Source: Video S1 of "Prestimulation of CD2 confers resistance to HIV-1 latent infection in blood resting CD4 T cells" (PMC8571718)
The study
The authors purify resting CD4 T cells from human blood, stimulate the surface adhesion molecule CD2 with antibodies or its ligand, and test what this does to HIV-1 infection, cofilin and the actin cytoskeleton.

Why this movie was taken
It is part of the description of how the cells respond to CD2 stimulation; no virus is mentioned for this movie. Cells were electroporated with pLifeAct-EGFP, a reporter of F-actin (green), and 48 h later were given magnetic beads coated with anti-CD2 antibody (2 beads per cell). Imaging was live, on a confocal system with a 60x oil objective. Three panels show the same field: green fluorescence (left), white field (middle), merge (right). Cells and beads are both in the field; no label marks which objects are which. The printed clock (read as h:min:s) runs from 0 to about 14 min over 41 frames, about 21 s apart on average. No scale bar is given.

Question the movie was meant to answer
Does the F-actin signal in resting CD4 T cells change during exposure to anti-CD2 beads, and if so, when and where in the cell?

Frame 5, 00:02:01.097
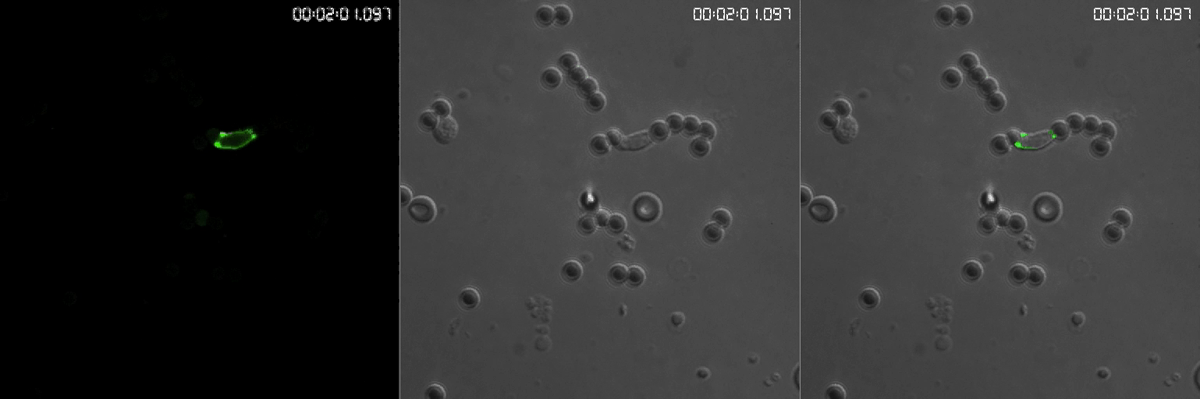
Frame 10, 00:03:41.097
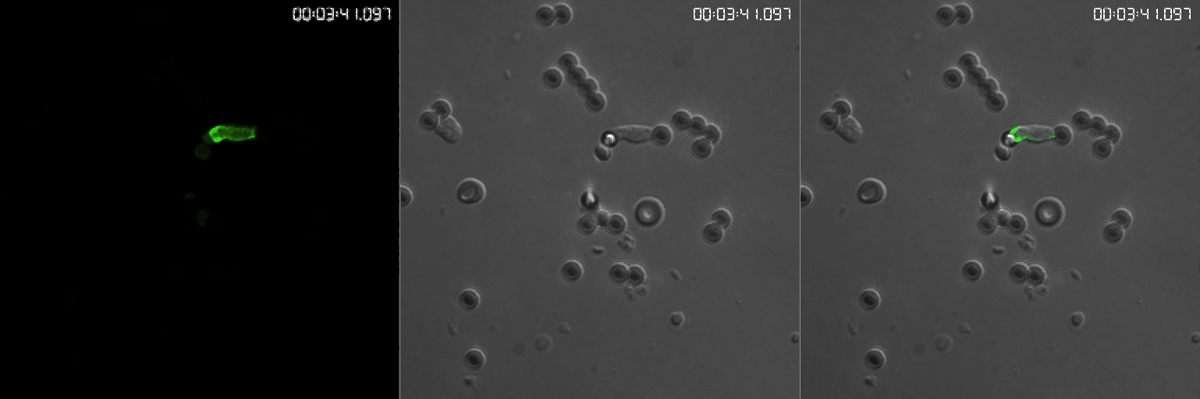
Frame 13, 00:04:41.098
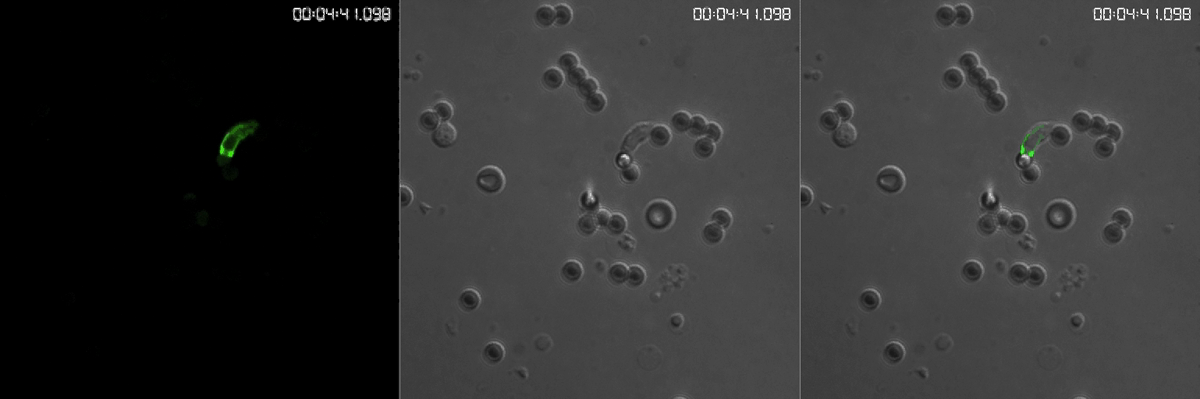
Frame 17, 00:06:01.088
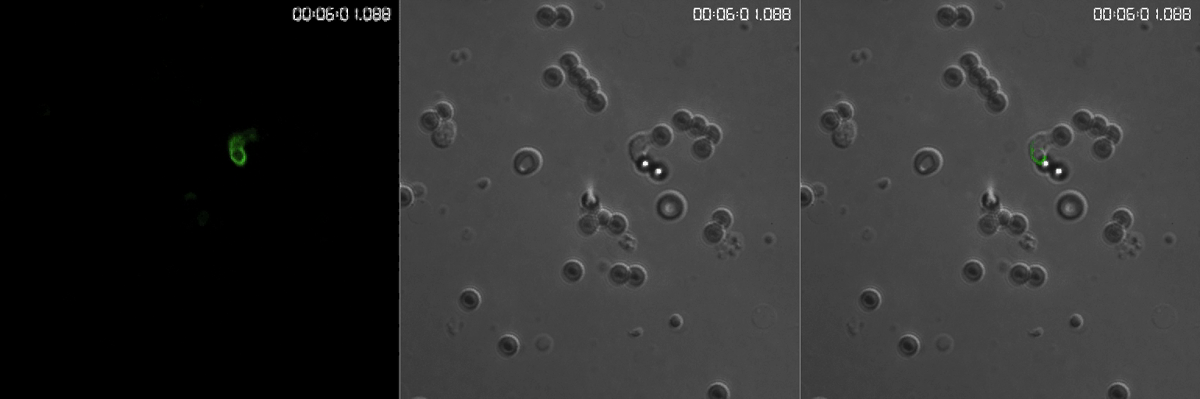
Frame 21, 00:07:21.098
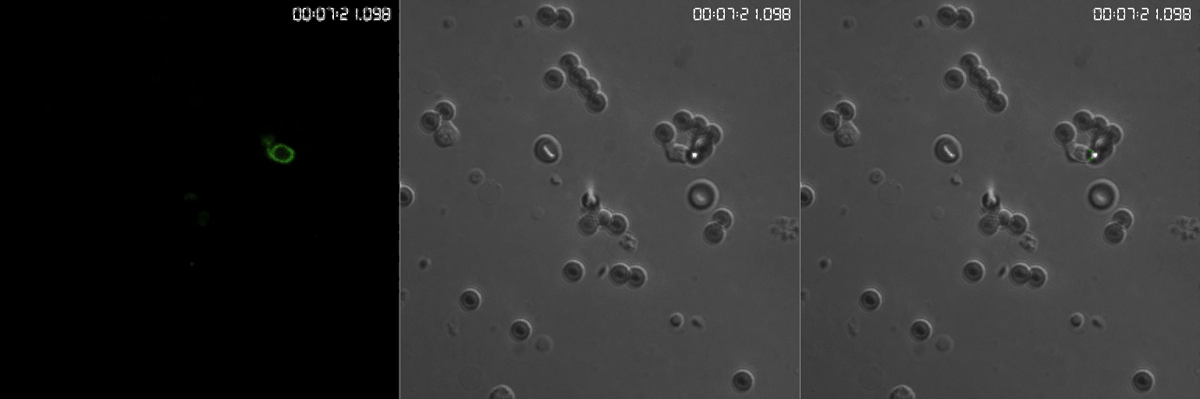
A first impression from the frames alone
The cell turns end over end, swapping its pivot from one bead contact to the other in the same rotational sense. Seen in frames: the line from the trailing contact to the leading contact turns one way through well over half a turn. In the first half (frames 5-21) the leading bead is nearly fixed and the trailing end bends, hooks and swings round it. In the second half (about frames 25-33) the refractile bead is nearly fixed and the leading bead swings round it in the same sense. The notes describe each swing separately but not the shared handedness or the exchange of pivots. Inference: the cell may alternate grip and release at two adhesive contacts, a pivoting gait on movable beads. A torque bias from a chiral actin cortex (known in some other adherent cells) is possible. One cell cannot separate this from chance, flow or bead attraction.

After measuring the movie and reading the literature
T cell between two beads swings, swapping pivots
One T cell with a bead at each end turned about 260 degrees by swinging first one bead and then the other, but it had turned the opposite way just before and fluid was moving past it, so this single case is no evidence for a walking gait or a built-in handedness.

The cause of this motion cannot be tested here: one cell, one pivot exchange, no other movie, no control without flow or without a live cell. The motion itself is real. A LifeAct-positive T cell carries a dark bead (L) at one end and a refractile bead (T) at the other. From frame 5 to 33 the line from T to L turns counter-clockwise by 262 degrees. In frames 10-21 T travels 86 px while L shifts 4; in frames 25-33 L travels 55 px while T shifts 7. Fixed beads do not move.

Handedness is not supported. The same cell turned 57 degrees the other way in four of four steps just before, and stopped turning afterwards. Two later swings agreeing is a coin toss. A second bead-carrying cell gives no consistent sense, though its fastest steps are ambiguous.

A stepping gait is not supported either. In frames 5-33 the LifeAct edge stays at T in 29 of 29 frames and within about a bead radius of L in 27 of 29, so no cell-bead release is seen. LifeAct is stronger at T in 9 of 9 frames when T swings and 9 of 9 when T is the pivot. What changes is which bead is held from outside. T lands on a bead pile at frames 21-24. What holds L is unknown: it touched the bead chain only at frame 5, and a gap is seen afterwards, so settling on the glass is a guess.

The medium drifts right at about 7 px per frame by three hand-picked floaters, less by field-wide matching. T moves at that speed in frames 10-21. But a rigid-tether drift model predicts only 43 of 145 degrees, then 20 of 80, and 12 of 57 for the earlier turn. In frames 25-33 L moves downward, across and partly against the drift.

That second swing is the part worth a second look. As L comes free, LifeAct beside it rises from 50-70 to about 200 and the bent cell straightens. The cell may be hauling the bead. However, LifeAct at T rises too after a dim spell, so refocusing explains the rise as well.

The paper reports actin at the bead contact and no turning; Figure 3C shows the cell horizontal, then vertical, without comment. The nearest paper opened describes T cells anchored at one end and steered passively by flow. What is left as new is one swap of pivots in one two-bead cell.

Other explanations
1. Active hauling as main driver of the second swing (about 30%; see novel case). For: cross-drift motion, cell straightening, LifeAct arm at L. Against: refocusing confound; no control.

2. Repeated grip-and-release gait (about 5%). For: 1 real exchange. Against: no cell-bead release in f5-33; only one exchange. LifeAct is higher at T than at L in 9/9 frames when T swings (share 0.83, f10-18) and 9/9 when T is the pivot (0.74, f25-33), so it does not switch ends, although the two ends are nearly equal at f26-27.

3. Chiral cortical torque (about 2%). For: 22 of 28 steps positive in f5-33. Against: 4 of 4 negative in f1-5; steps are autocorrelated; two swings agreeing has chance odds of one in two; n = 1 cell; the second cell is mixed or ambiguous; the bead pile limits one side.

4. Flow alone (about 3%). Drift is real but fails on magnitude in all three swings and on direction in f25-33. Local flow beside the cell was not measured.

5. Bead-bead attraction alone or artefact (<2%). One 45 deg jump at f20-21 fits capture; the other steps are gradual.

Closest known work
Nearest opened: PMC10651737 (passages), a review of upstream migration: T cells attached at one end with the other end detached, steered passively like a wind vane (it cites Valignat 2014, not opened). Same: one end anchored, the other free. Differs: crawling on ICAM-1/VCAM-1 under applied shear, no beads, no pivot swap. What is left as new: one T cell with a bead at each end changing which bead serves as pivot once.

PMC3212573 (passages): tail-attached Dictyostelium with the body free; walking by alternating pseudopods. Same: anchored amoeboid cell. Differs: no beads or pivot exchange in the passages read.

PMC10942803 (passages): actin-dependent chirality of C2C12 cells scored over many patterned rings; here n = 1 cell.

PMC6527183: abstract opening only, endothelial chirality.

PMC8571718 (source, opened): actin at anti-CD2 beads, no kinematics. Ten searches found no paper on pivot exchange; the index covers only open PMC titles and abstracts.

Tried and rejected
My own first reading, that L was held by and then pulled off the bead chain, was rejected: contact fits only f5.
My first LifeAct shares (77%, 66%) used overlapping windows; replaced by non-overlapping ones (0.83, 0.74), same direction.
Circle detection was too noisy; hand-seeded refinement used. T refinement follows the highlight, which can be about 5 px off the bead centre.
LifeAct ellipse axis jumps when the cell bends or the patches split.
Field-wide debris matching gave small rightward medians (0.1-1.8 px/frame), well below the three hand-seeded floaters; stuck objects contaminate it, so drift magnitude near the cell is uncertain.
The panel offset check gives 400 px rather than the 402 used, a 2 px shift between green and white.
Stage drift rejected. No p value: steps are not independent.

